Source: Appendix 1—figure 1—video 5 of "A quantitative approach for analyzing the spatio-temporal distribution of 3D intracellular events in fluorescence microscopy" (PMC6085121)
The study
The authors present QuantEv, software that measures where labelled structures and their tracks lie inside a cell, and apply it to Rab6 and Rab11 membranes in cells of different shapes.

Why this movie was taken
It is an example from the Rab11 dataset: a live RPE1 cell spread on a disk-shaped fibronectin micro-pattern, with no drug if the identification is right. One grey channel shows fluorescent Rab11, a marker of recycling membranes (called mCherry-Rab11 in one place and Rab11a-GFP in another). Imaging is by TIRF, which mainly shows the part of the cell close to the coverslip. Single panel; nothing is labelled. Frame interval and scale are not given; no clock or scale bar is visible. The file has 797 frames.

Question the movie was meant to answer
How are Rab11-positive membranes distributed near the cell surface in a disk-shaped cell, and how do they move over time?

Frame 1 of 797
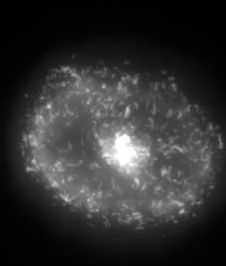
This RPE1 cell, held in a disk by its fibronectin pattern, is sorting internalised membrane and returning it to the surface. Rab11, in its GTP-bound form, sits on recycling endosomes and their carriers. In other work these membranes gather in a recycling compartment around the centrosome, travel along microtubules by kinesin and dynein, and are captured by myosin V on cortical actin before some fuse with the plasma membrane. The movie probes how this pool is arranged near the coverslip and how it moves, with cell shape held constant.

At the start, the Rab11 membranes are already polarised into two pools. A dense mass near the cell centre, with a fainter ragged fringe, is probably the pericentrosomal recycling compartment; its intensity suggests that some light from above the thin TIRF layer is included. Puncta and short tubules crowd a broad band beneath the cell margin, where carriers would await docking or fusion. Between them carriers are sparser, and several elongated ones point roughly outward from the central mass, as expected on radial microtubules, although motion during exposure could also stretch them. The dim, carrier-poor area beside the compartment probably lies under the nucleus. One frame cannot show direction of travel or fusion.

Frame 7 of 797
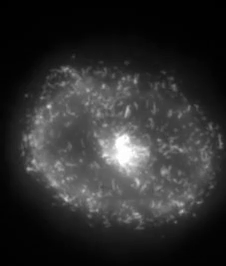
Over these few frames, the Rab11 system keeps its two-pool layout, and most carriers barely move. The elongated carrier just outward of the central compartment, the rod at the far margin and the bright punctum near the opposite margin all hold their place and shape. Motion during exposure is therefore an unlikely explanation for these particular elongated forms, which are more probably true tubules or closely lined-up vesicles. Holding still would fit tethering to cortical actin by myosin V or a pause on microtubules, but the frames cannot separate these.

Small changes occur locally. Beneath the presumed nucleus, a thin tubule that ran up to a punctum now looks shorter and separate from it, which could be retraction, scission or one end leaving the TIRF layer. The compartment's fringe looks more finely stranded, though image sharpening may contribute. No carrier can be followed on a long run, and no fusion is evident.

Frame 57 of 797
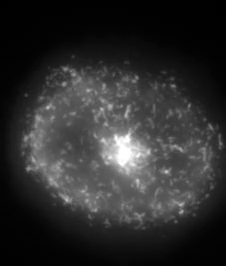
The recycling compartment is now remodelling while the overall two-pool layout holds. Its core, a rounded lobe at frame 7, progressively becomes forked, and by frame 57 a thin process reaches from one prong toward the margin. The process builds up over several sampled frames and persists, so it is probably a tubule being drawn out along a microtubule by kinesin, a known way for recycling endosomes to form carriers. Membrane already there could instead have moved into the TIRF layer, and I see no scission.

Peripheral carriers differ in stability. The rod just outward of the compartment and the one at the far margin still hold position, which strengthens the case for tethering over a brief pause. The punctum near the opposite margin also stays, standing out most around frame 39 and returning to its starting contrast by 57, so it is retained rather than released. Around them, many smaller puncta have rearranged: one loose cluster between compartment and margin has condensed into a bright spot, perhaps by clustering or homotypic fusion.

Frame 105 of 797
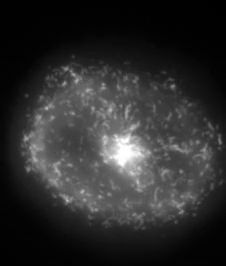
The recycling compartment keeps extending membrane outward, now along several directions. The process that grew from one prong persists, and its outer part thickens and brightens until it is a stout rod still close to the core. More Rab11 membrane has probably moved into it, perhaps drawn along the same microtubule, although sinking deeper into the TIRF layer would also brighten it. The core itself goes from forked to star-like, with short arms toward the nearer margin, as expected if tubules follow microtubules radiating from the centrosome. Scission is still not evident.

The bright spot between compartment and margin loosens into a curved element and a separate punctum, so its earlier condensation was more likely reversible clustering than homotypic fusion. Nearby, a wavy tubule becomes longer toward the margin, by growth or by joining neighbouring carriers. The rods outward of the compartment and at the far margin remain in place, again favouring tethering.

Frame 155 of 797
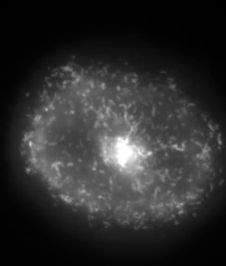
The recycling compartment now sustains a long tubule and then appears to divide it. The stout process at the core straightens and thins as its tip moves toward the margin, which fits membrane pulled taut along a microtubule, probably by kinesin. By frame 147 its outer part looks like two strands, and by 155 it is clearly forked. This could be branching onto a second microtubule or two tubules lying side by side; no carrier is seen to detach.

The core loses its star-like arms and becomes more compact, while an arm on another side resolves into a bent strand ending in a bright spot, so individual extensions are short-lived.

The rod just outward of the compartment thins, gains a side arm and trails toward the core, which weakens my earlier case for its stable tethering; the far-margin rod still holds. The wavy tubule shortens into a hooked form, so its lengthening was reversible. A punctum at the nuclear-side margin brightens and persists, suggesting arrival or closer apposition to the membrane rather than a brief fusion flash.

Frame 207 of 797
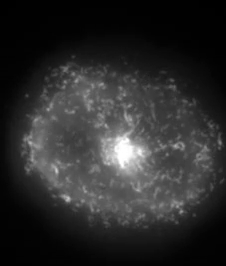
The recycling compartment keeps its long tubule anchored while remodelling it, and a small carrier appears to leave the tubule's tip. The fork opens into a clear Y whose inner arm meets a neighbouring strand. Around frames 161 to 165 a small spot separates from the tip of the outer arm, moves farther from the core over the next dozen frames and stretches sideways toward another strand. This fits scission followed by transport along a microtubule, although a spot entering the TIRF layer beyond the tip could look similar. By about frame 190 the inner arm's link is gone, leaving one curved tubule and a separate strand with a thicker inner end. Membrane may have passed to the neighbour by contact and scission, but two overlapping tubules sliding apart would look the same. The remaining tubule then bends and its outer part fades, suggesting lost tension, thinning or lift out of the TIRF layer.

Farther out, the hooked carrier between compartment and margin curls into a ring, and a branched carrier near the nuclear-side margin compacts into a rod, so membrane also reshapes away from the core. The bright punctum at that margin dims partly around frames 195 to 199 but stays in place, so it lifted slightly or lost some membrane rather than fusing completely. The far-margin rod still holds, consistent with tethering.

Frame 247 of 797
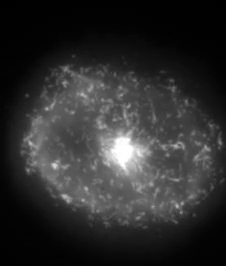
The recycling compartment now draws in one long tubule while extending membrane on its opposite side. The curved tubule stays rooted at the core and approaches the neighbouring strand again around frames 220 to 227, then shortens to a stub by frame 247, leaving that strand outside. Loss of kinesin pull or dynein-driven retraction could explain this; scission, or the outer part lifting out of the TIRF layer, could too. Meanwhile the core broadens and brightens, and its opposite tip sharpens into a spike, most clearly by frames 240 to 247. Rab11 membrane may be accumulating there, or more of the compartment may have settled toward the coverslip.

Farther out, a beaded strand between compartment and margin stays aligned until frame 227, then breaks into a loose cluster by 234, suggesting linked vesicles or a fragmenting tubule. The ring-shaped carrier opens into a hook, so its closure was reversible, while the rod near the nuclear-side margin rounds up. The far-margin rod still holds.

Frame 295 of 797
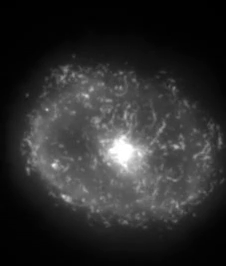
The recycling compartment sends out a new tubule on the flank beside its earlier long one. A short strand at the core's fringe by frame 255 lengthens quickly to frame 263, pointing away from the core, and is straight by 271. This is the clearest outward extension so far and fits kinesin drawing membrane along a radial microtubule. Its tip then advances little while the shaft becomes beaded by frames 279 to 295. The beads may be membrane swellings, tubule constrictions before scission or vesicles queued on one track; its inner end looks faint, but detachment is not certain.

The core loses its opposite spike and takes on short, blunt arms, so that protrusion was transient. The stub is again joined to outer strands by fine threads, clearest at frame 287, suggesting renewed extension or overlap.

Farther out, the hooked carrier separates into spots, while a bar-shaped tubule already lying part-way to the margin curls into a J and keeps its place. The far-margin rod still holds, so local anchoring persists beside active remodelling.

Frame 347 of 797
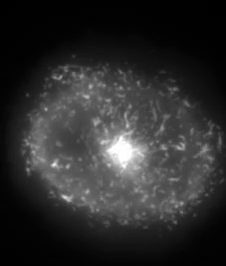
The recycling compartment seems to have released, or nearly released, its beaded flank tubule. The tubule's inner part fades while membrane gathers into a shorter, thicker carrier by frames 312 to 321, leaving a gap next to the core. Scission followed by recoil of the freed membrane would explain this. However, a faint inward tail at frame 330 means a thin connection, or a tubule partly above the TIRF layer, remains possible. The carrier then stretches outward again from a swelling and splays at its outer end by frame 347, perhaps because motors pull on more than one microtubule, but it makes no long run to the margin.

The core meanwhile sends out a new curved arm, evident at frame 338 and sharper at 347, and becomes pointed on several sides, so tubule formation continues. Beyond it, a second strand appears alongside an existing one, by splitting or arrival. Midway to the margin, a curved tubule becomes a short, straight rod by frame 330. The far-margin rod still holds.

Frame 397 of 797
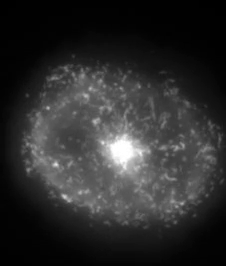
The recycling compartment retracts its extensions near the coverslip while carriers around it keep reshaping. Its pointed core rounds up by about frame 364, and the curved arm stays as a short spur to around frame 380 before merging into a diffuse fringe by 397. Membrane probably flowed back as motor pull was lost, though a shift out of the TIRF layer could look similar. The wavy strand just beyond persists, with a thin inner end now reaching toward the core.

A straight strand appears by frames 364 to 372, lying across the radial direction and nearly meeting a radial tubule, then tilts but is still in place at 397. It may follow a crossing, non-radial microtubule, so not every track need point straight from the centrosome. Of the paired radial strands, only one stays distinct.

The beaded tubule's remnant splits, then shortens into a compact hook without reaching the margin. Midway to the margin, the short rod gains a bent extension. The far-margin rod keeps its length until about frame 385, then its thick middle thins, so even a well-anchored carrier can lose or redistribute membrane.

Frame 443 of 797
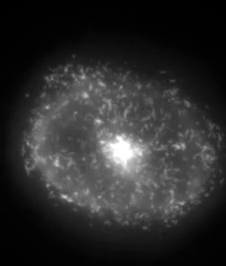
The Rab11 system now extends membrane inward as well as outward. A looped carrier between the compartment and the margin opens into parallel strands, then by frame 420 draws a thin, straight thread toward the strands flanking the compartment. Dynein pulling on a microtubule could explain this inward growth, although a tubule settling into the TIRF layer would look similar. The thread stays straight at frame 428, then gives way to a loose beaded line by 443, through fragmentation or lost tension.

The wavy strand beyond the core loses its thin inner end and shortens, so its link with the compartment was brief. On the side away from it, fine, roughly radial strands appear around frames 412 to 428, then break up into puncta, and the curved tubule midway to the margin becomes branched.

The core changes from rounded to angular, with a renewed spike and a lobe on the opposite side. The retraction in my last note was therefore a temporary phase of continuing remodelling.

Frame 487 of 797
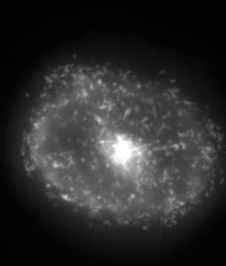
The recycling compartment reorganises the flank facing a row of outer carriers, where membrane becomes aligned radially. Short strands outside the core line up into a nearly straight, beaded line by frames 465 to 480, leading to a bright, hooked carrier that hardly moves. From frame 472, fine straight spikes leave the core toward this line. Kinesin drawing tubules along one shared microtubule bundle would explain the alignment, but a gap of faint signal remains, so neither continuity nor transfer of membrane is shown.

On another side, a rounded punctum beyond the core stretches into a short rod pointing roughly back toward it by frame 465, and a faint strand appears between them by 472. This fits motor pull on a radial track, although the direction of travel is unclear. Farther out, one radial rod becomes shorter and thicker, while a beaded line gives way to a chevron, perhaps two tubules meeting or one branching. The far-margin rod is now reduced to a short piece and a separate small spot, both of which stay put, so anchoring persists at points after the tubule between them has gone.

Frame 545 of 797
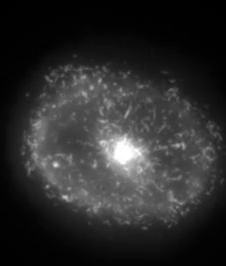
The recycling system draws out long, thin tubules around the compartment, but they do not last. On the flank nearest the presumed nucleus, the short rod just beyond the core gains a fine inward extension by frame 516. It becomes a long, gently curved thread that passes beside the core, then thins and breaks up by 545. Dynein pulling along a microtubule could explain the inward growth, and lost tension or scission the breakup; movement through the TIRF layer could mimic both. Just below it, a straight strand pointing into the core sharpens from frames 516 to 535, then collapses into a hooked cluster. On the opposite flank, a wavy tubule appears around frame 535, well outside the core, and is still visible at 545.

The core loses its long spikes and becomes more compact. The radial line of outer carriers persists, yet the gap to the core remains, so direct membrane transfer gains no support.

Elsewhere, an irregular membrane patch near the nuclear-side margin condenses into a round spot, by clustering or fusion, and carriers near the far margin arrange into a ring. The two remnants of the far-margin rod keep their places.

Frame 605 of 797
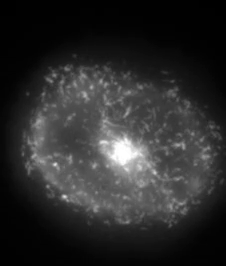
The recycling compartment now projects a long radial tubule on the flank where only a wavy outer strand had been visible. That strand first leads out to a bright carrier near the margin. From about frame 557 a second, straight tubule leaves the core's edge, and by 575 the two run side by side, as expected if kinesin draws tubules along a shared microtubule bundle. Rab11 signal along the inner stretch more than doubles between about frames 543 and 627 as the tubule thickens and a bright swelling shifts outward along it. By 595 its outer end bends toward a curved carrier that has hardly moved, and by 605 the swelling sits at the bend, perhaps where the tubule switched to a crossing microtubule. The faint thread beyond may join the carrier, but overlap would look the same, and no transfer or scission is shown.

Membrane near the margin moves the other way: the bright carrier shifts slightly inward up to about frame 597, then breaks up by 601 as the outer strand fades. Retrograde pull by dynein could explain this, as could exit from the TIRF layer.

On the opposite side of the core, fine, nearly parallel strands appear from frame 575, and the core becomes spiky again. The radial line of outer carriers loses its inner portion to scattered puncta while its hooked end stays, so the alignment was temporary. The marginal ring collapses into a cluster.

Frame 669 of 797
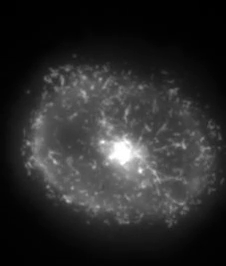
The recycling compartment keeps feeding membrane along the same radial path. The tubule that ended in a swelling straightens by frames 616 to 637, so membrane that had collected at the bend probably spread along the shaft under renewed motor pull. Signal on this inner stretch is highest around frame 651. By 658 the outer part looks doubled. By 669 it splays, one thin branch continuing toward the margin and another nearing the curved carrier, as expected where microtubules cross, although overlapping tubules would look alike.

The line of outer carriers, scattered at 605, is again a radial strand leading to its hooked end, and other short strands nearby also point toward the core. Reuse of the same path suggests that the microtubule outlasts the membrane on it.

On the nuclear side, the parallel strands loosen into a fringe, and a short bar beside the core condenses into a round spot by about 641. A punctum on another side of the core brightens and persists, suggesting accumulation or closer apposition. Near the nuclear-side margin, the round spot loses its peak brightness from about 631 to 643, but its membrane spreads over a larger area and by 669 forms a branched rod in the same place. Its total signal is not lost, so the spot was pulled into tubules, probably by motors, rather than emptied by exocytosis.

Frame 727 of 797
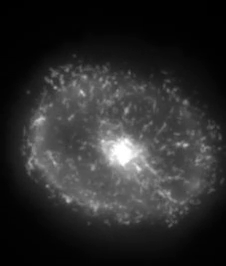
The recycling compartment's long radial tubule breaks up, and Rab11 membrane accumulates farther out along the same path. The splayed tubule lengthens to frame 679 and thickens by 688, losing its contact with the curved side carrier. By 698 its middle is fragmented while elongated membrane gathers near the margin, forming a small mesh by 717. The signal falls near the core after its earlier peak, is highest in the middle of the path near 687, and is high near the margin from about 711. This order fits scission followed by kinesin-driven outward transport, the best support so far for delivery along this path. However, a strand already lay near the margin before the tubule broke, no single carrier can be traced across the gap, and local carriers may have clustered there. A straight inner strand persists beside the core at 727, so the path is still occupied.

Beside the tubule, a small ring-shaped compartment stands out from about frame 679 to 707, then loses its outline. Rab11 on the membrane around an unlabelled lumen would look like this, as in a swollen recycling endosome, although a curled tubule is possible.

The bright punctum on this flank stretches into a rod whose inner end nears the core, probably under motor pull along a microtubule. The opposite, nuclear-side punctum holds to 708, then fades into the fringe. The line of outer carriers breaks into puncta again by 698, keeping only its bright outer end. At the nuclear-side margin, a patch brightens from about 698, suggesting accumulation or closer apposition to the membrane.

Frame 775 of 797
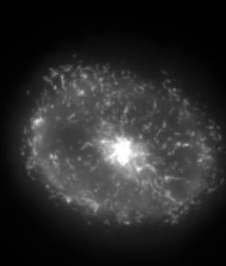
The recycling compartment renews its short tubules on several sides, so its centre becomes star-like again. On the nuclear side, a horizontal spur sharpens from about frame 733 and joins the core to a punctum that recovers only part of its earlier brightness. Beyond it, loose spots beneath the presumed nucleus line up by frames 759 to 767 into a bent strand reaching toward the spur. Kinesin drawing membrane outward or dynein drawing carriers inward could explain this, and a faint gap leaves continuity unproven.

On the flank with the long radial path, the straight inner strand gives way to an arched tubule that seems to meet the bright carrier beside the core, probably through lost tension or a crossing microtubule. Farther out, the mesh thins, but a strand still points to the margin.

At the nuclear-side margin, the bright patch persists and compacts, which favours retention over brief fusion. A nearby rod holds until about 759, then breaks into spots, by fragmentation or partial exit from the TIRF layer.

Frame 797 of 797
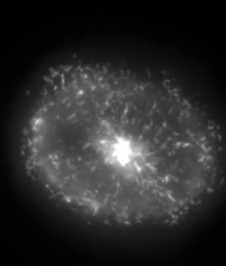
The recycling compartment divides its arched tubule, or loses the bridge within it, while a new thread reaches out on the neighbouring flank. At frame 775 the bright carrier beside the core is joined to the arch, but this link thins from about frame 786. By 797 two short, roughly parallel rods remain, both pointing outward. Scission with each piece drawn along its own microtubule would explain this, but so would two overlapping tubules parting or the bridge leaving the TIRF layer.

On the neighbouring flank, a fine, gently curved thread leaves the core from about frame 787, seems to meet the innermost of the outer carriers by about 791 and is still there at 797. A new tubule drawn along the path these carriers occupy would explain this, and it is the first time the gap between them and the core looks bridged, although overlap without fusion would look the same. Farther out, a punctum's long tail collapses into a cluster. On the nuclear side, the bent strand weakens while an oblique strand in the fringe sharpens.

The marginal patch persists, which again favours retention. The movie ends with its original two-pool layout, so short-lived tubules remodel within a stable arrangement; neither fusion nor a complete core-to-margin journey has been demonstrated.

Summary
Rab11 marks recycling membranes that return internalised cargo to the surface. In other work Rab11 acts with the exocyst in tethering recycling vesicles to the plasma membrane (PMC4571095), kinesin-3 draws out Rab11-positive tubules (PMC9081326), and myosin Vb can tether peripheral endosomes to cortical actin (PMC2533098). This RPE1 cell kept two pools throughout: a dense central one, probably pericentrosomal, and scattered carriers concentrated beneath the margin.

The central compartment stayed in place but continually changed shape. It formed a long tubule (frames 57–155) that forked, seemed to release a small carrier from its tip (161–165), bent and shortened by 247. Another extended around 255–271, became beaded and probably separated by 321. The core rounded by 364–397, then regained spikes. From about 557 a tubule followed a radial path, straightened by 637, splayed by 669 and fragmented by 698. Signal along this path was highest near the core around 651, midway around 687 and near the margin from 711, which fits outward transfer. The core ended star-like (775–797). Kinesin and dynein pulling on microtubules probably drove these changes, although movement through the TIRF layer could mimic some. A rod at the far margin held its length to about 385, then thinned to a short piece and a separate spot that stayed to the end.

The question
The movie answers the question partly. Distribution is clear: frames 1, 155, 397, 605 and 797 all show the dense central pool, with most carriers beneath the margin. Detected puncta are about 1.3 times denser in the margin band than between the pools, and about twice as dense as under the presumed nucleus. The arrangement is not symmetrical, and the cell's outline is oval rather than a full disk. Elongated membrane between core and margin points within 30 degrees of radial 44–60% of the time in the two quadrants with the strongest radial bias, both away from the nucleus (one third expected by chance). Along the nuclear-side margin most lies parallel to the edge.

Motion is mostly local. Carriers that could be tracked had a median net shift below 1% of the cell's width, and those that shifted farthest went inward about as often as outward (27 and 24 of 71), so trafficking looks two-way; fast runs would escape this tracking. Tubules extend along roughly radial paths (255–271, 557–669, 787–797), while others retract or fragment (220–247, 321, 698). No carrier was followed from core to margin. No fusion was demonstrated, and Rab11 labels the carrier's membrane rather than its cargo, so it would report fusion poorly. Speeds cannot be given without interval and scale. The file numbering points to an untreated cell, since the file numbered 8 shows a different one, but one cell cannot establish the typical behaviour.

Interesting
1. Membrane repeatedly occupies the same places. A row of outer carriers aligned by 480, scattered by 605 and re-formed by 669, while bright membrane stayed at its outer end throughout, changing from a bent tubule to two adjacent spots; a thread from the core reached this row at 791–797. Stable microtubules or a docking site could explain this. I am fairly sure of the recurrence, unsure of the cause. Image Rab11 with microtubules, then apply nocodazole.

2. Membrane beneath the margin changes its pattern more slowly than membrane between the pools: the correlation between images 400 file frames apart is about 0.28 near the margin and 0.13 between the pools. The far-margin rod and its two remnants are the clearest case. Persistence is measured; tethering to actin is a guess. Image actin or adhesions alongside Rab11 and disrupt myosin V.

3. Tubules often became beaded or split (279–321, 698), and some membrane extended or shifted inward (420, 516–545, 550–600). Scission and two-way motor pulling are plausible, but focus changes remain possible. Faster dual TIRF and volume imaging, photoactivated Rab11, a pH-sensitive cargo to report fusion, and acute kinesin or dynein inhibition would test this.

